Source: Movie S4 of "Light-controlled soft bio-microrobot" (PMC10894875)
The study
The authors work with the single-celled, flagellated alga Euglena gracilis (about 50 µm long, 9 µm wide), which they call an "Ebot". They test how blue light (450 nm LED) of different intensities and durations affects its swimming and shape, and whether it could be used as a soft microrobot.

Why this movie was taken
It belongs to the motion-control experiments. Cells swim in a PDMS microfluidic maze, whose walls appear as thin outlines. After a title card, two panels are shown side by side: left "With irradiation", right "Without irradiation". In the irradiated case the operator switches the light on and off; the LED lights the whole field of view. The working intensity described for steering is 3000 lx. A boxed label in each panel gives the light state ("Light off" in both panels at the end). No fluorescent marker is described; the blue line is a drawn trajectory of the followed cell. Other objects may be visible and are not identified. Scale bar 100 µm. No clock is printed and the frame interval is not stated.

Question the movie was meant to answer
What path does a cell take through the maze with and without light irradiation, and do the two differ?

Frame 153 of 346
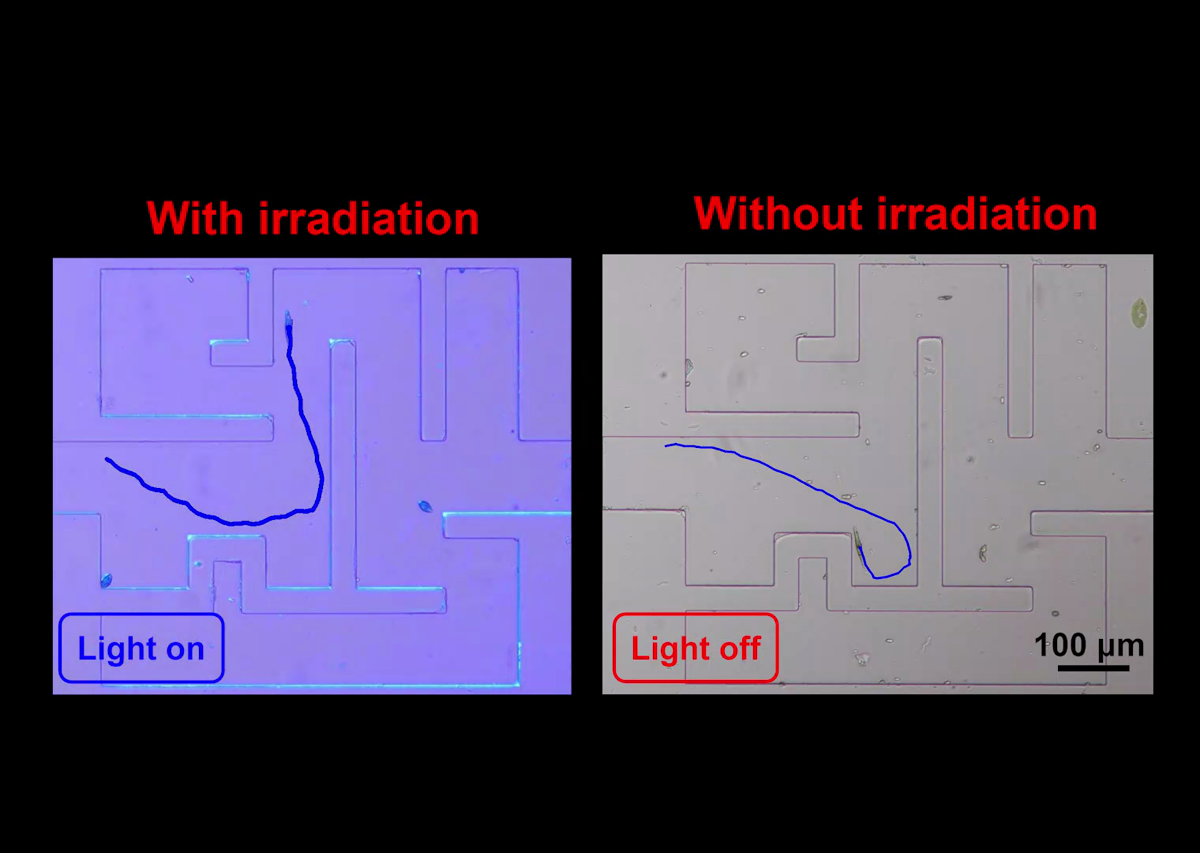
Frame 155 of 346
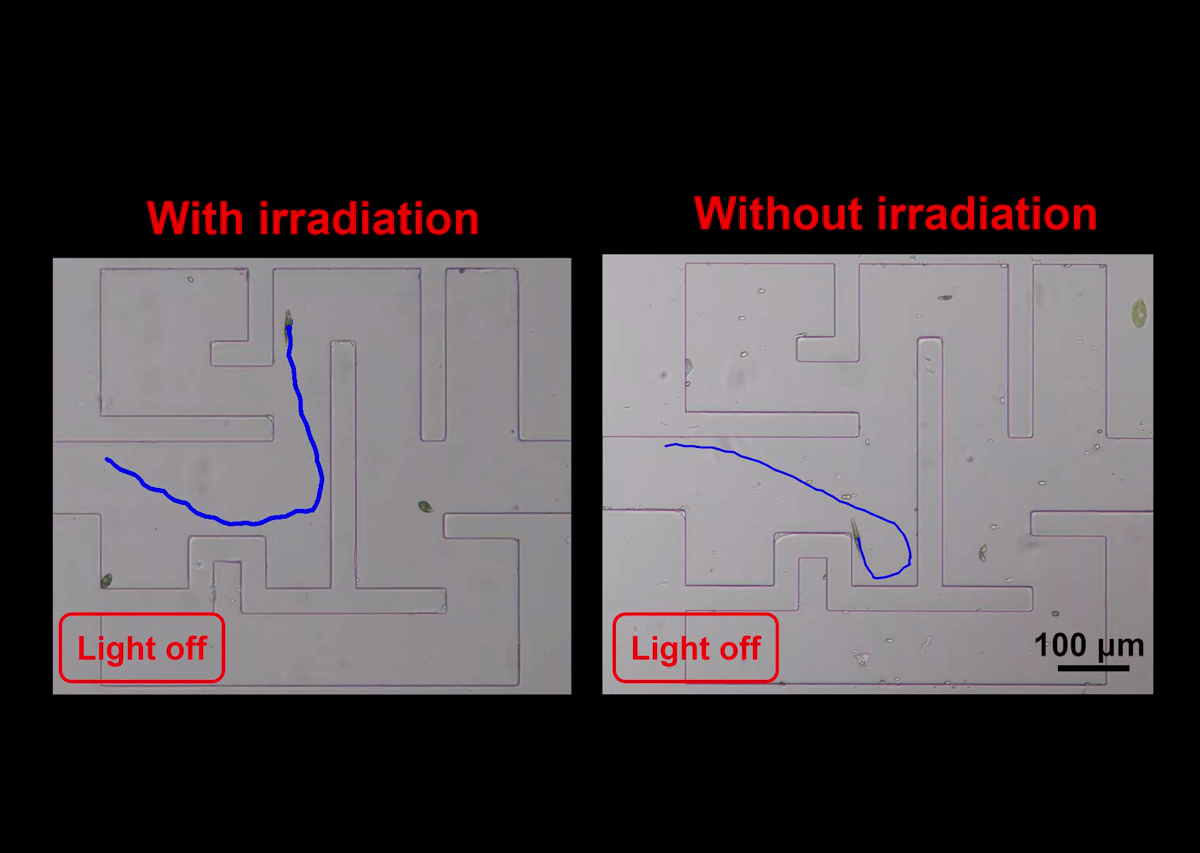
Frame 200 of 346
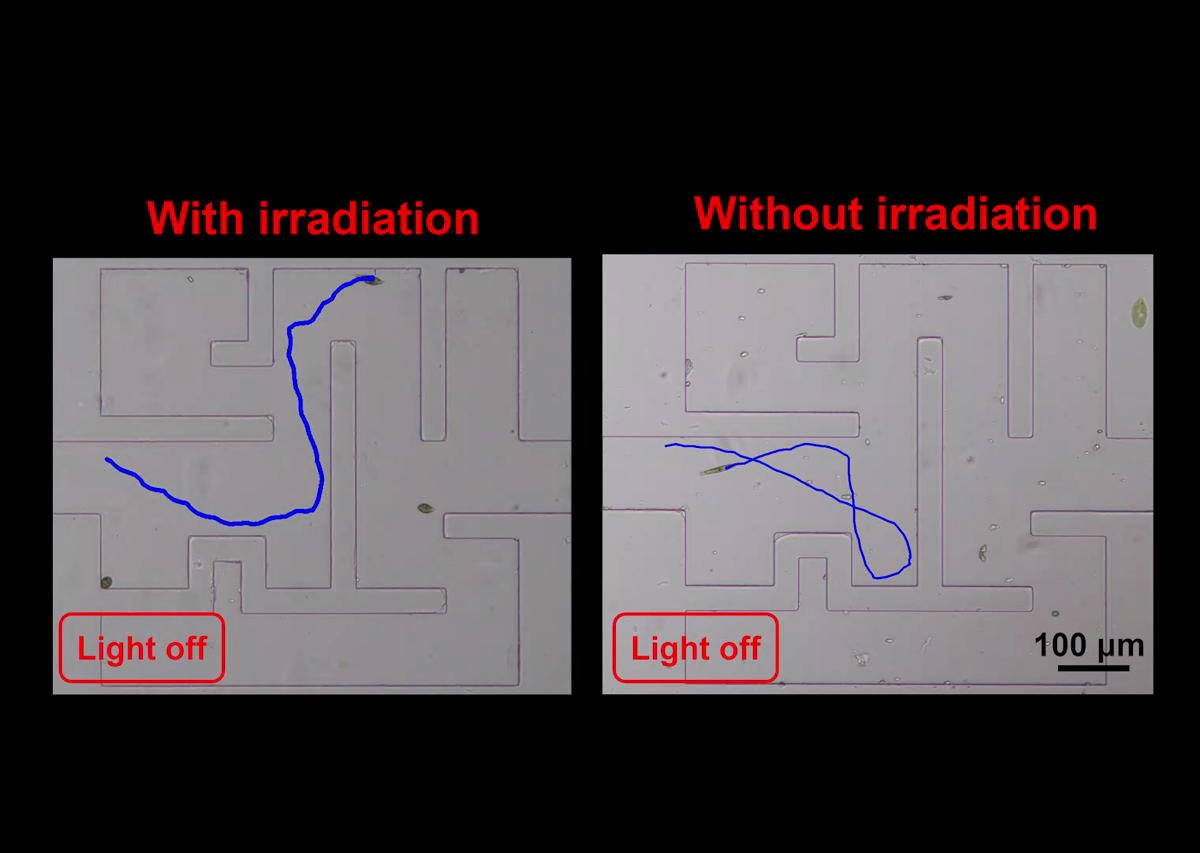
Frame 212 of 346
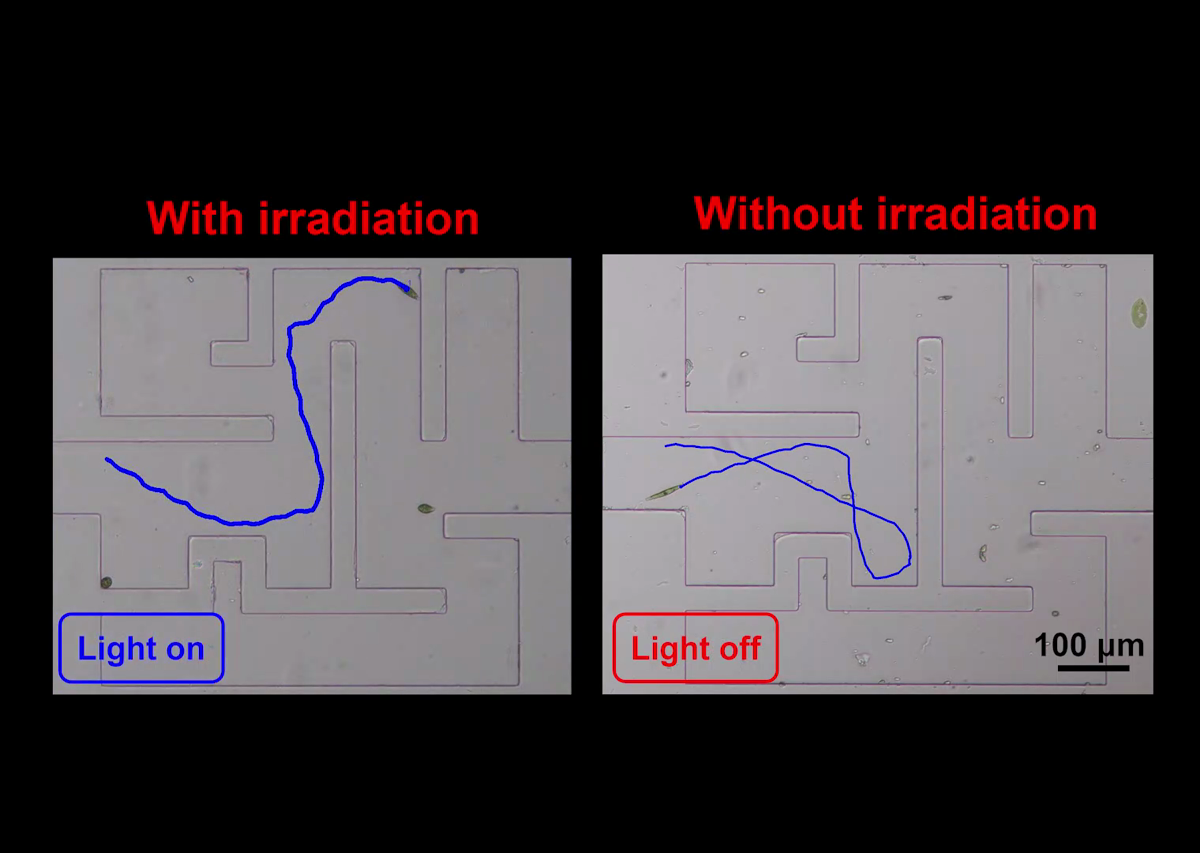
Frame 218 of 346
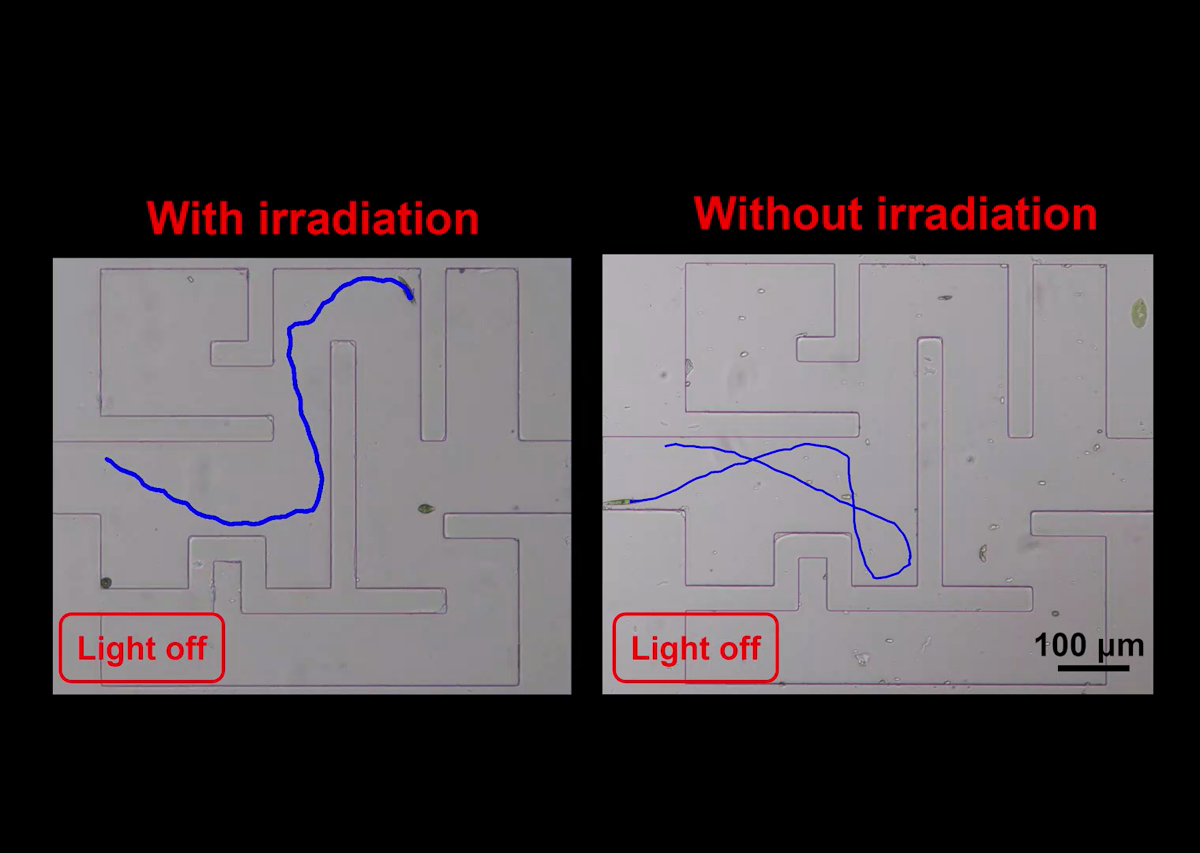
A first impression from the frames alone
The cell slips backward about 10 µm around light-off instead of just stopping. The notes measured a whole-body backward slip of about 10 µm after pulse 2, with the wall ahead still 60-70 µm away, and a similar slip as pulse 3 ended. It is established that a swimmer this small cannot coast or recoil once thrust stops, so a real slip needs reversed flagellar thrust, a fluid displacement, or a pull from body or flagellum contact. The neighbouring compact body does not slip by a similar amount, which argues weakly against bulk flow because that body may be attached. Inference: light-off may briefly produce a backward-pushing or recovery-type beat, which would be a different state from the sideways turn seen in pulse 4. Rebound from the divider remains possible for pulse 3 only.

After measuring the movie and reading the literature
Light-steered alga slips backward after two flashes
After two of four blue-light flashes one swimming Euglena moved backward by roughly a third of its body length while walls and nearby bodies stayed still, but the retreat did not clearly recur in six light-offs of another movie and its cause is untested.

Euglena pulls itself with a front flagellum, and strong blue light makes it stop and turn. The question was whether the maze cell also slips backward when the light ends.

Limits first. The flagellum cannot be seen, there are no tracer beads and the frame interval is not given, so the cause is untested. The repeat test came out against a general effect: Movie S3 has six light-offs at 3000 lx and no clear slip of this size. One of the six is ambiguous because the overlay hides much of the cell, and one could be judged only by eye.

In the maze movie the slip is there in 2 of 4 pulses. I fitted the body in the red channel, where the two light states look nearly alike, masking the drawn line. Around pulse 2 the cell is furthest forward at frame 148, drifts about 3 um back while still lit, and another 12-13 um by frame 163. After pulse 3 it creeps forward while lit, then lies 12 um back in the first unlit frame, 218, and about 16 um back by 222, before swimming on from 225. The images show the front retreating and the tail emerging. The tail was hidden beforehand, so some shortening of the body is not excluded. Walls do not shift and two compact bodies move less than half a pixel. The drawn line hides the retreat because it never erases. Pulse 1 is a plain stop and pulse 4 a turn on the spot.

Coasting is ruled out by physics and local flow is unlikely, so brief backward thrust is the best inference for these two events, at about even odds. A specific role for light-off is weaker: the onset matches the switch only in pulse 3, beside a wall, while pulse 2 starts in the light and mostly follows five or more frames after it. The unlit cell also backs up a little at walls, by up to about 6 um in noisy fits, so backing as such does not need blue light.

The source paper says the cell stops in its original position and picks a new direction, and Fig. 2i draws a smooth path. The image of Fig. S6 was not opened; its legend was read. A freeze when blue light ends is in print (PMC5325543), and beat switching is described in PMC11588070. What remains as new is only the backward displacement, in two events of one cell: a modest variant of a known response.

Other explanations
1) Backing-up phase of the ordinary avoiding reaction to light-on, not a response to light-off (a timing alternative within the thrust reading): fits pulse 2, whose drift begins in light; fits pulse 3 less well. About 0.3. 2) Wall contact or a flagellum caught on PDMS: possible for pulse 3 only. In the unlit panel, stops against walls gave small retreats, single steps of -2 to -4.4 px (up to about 6 um) in noisy fits at one wall and about 2-4 px by eye at the other. These show that small backward slips occur without blue light, which speaks against a light-specific cause, though they are smaller. About 0.15. 3) Bulk flow or stage motion: walls and neighbours still. About 0.05. 4) Body shortening, tilt, blue-light optics or line masking: lit-to-unlit shift in pulse 2 is only 1 px, but shortening was not excluded by a free-length fit. About 0.12 as the main cause. 5) Frames dropped at the LED switch: would change apparent speed and onset, not create a retreat; cannot be excluded.

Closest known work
Nearest opened: PMC5325543: E. gracilis rotates on site in blue light and shows 'instant freezing behaviour' when the blue light ends, citing Ozasa 2014 (not opened; not found in the search). Same: a halt at light-off before straight swimming. Left as new: only a 15-16 um backward displacement in 2 of 4 pulses of one cell. PMC11588070 (opened): forward and sideways-turning beats switch on light steps, other intermediate beats mentioned; no backward state in the passages read. PMC8075587 (opened): light changes flagellar extension; no backing found. PMC10894875 (source, opened). Recalled only, not tested: classical accounts (Jennings) of Euglena backing slightly before turning.

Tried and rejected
First crops missed the panel and were redone. Whole-track fit steps at f81 and f92 were rejected after viewing. The first unlit-wall fit locked on the drawn line and was repeated; the repeat changes fitted length (22 vs 40 px), so its -10 px step at f100 is rejected and the images are used. S3 automatic tracking locked on the scale-bar label for the event at 107, and its scale-bar reading was cut by the crop edge, so S3 sizes use the bar as seen on the sheet and are approximate. Seven literature searches were run, five naming backward motion; none returned a direct report.

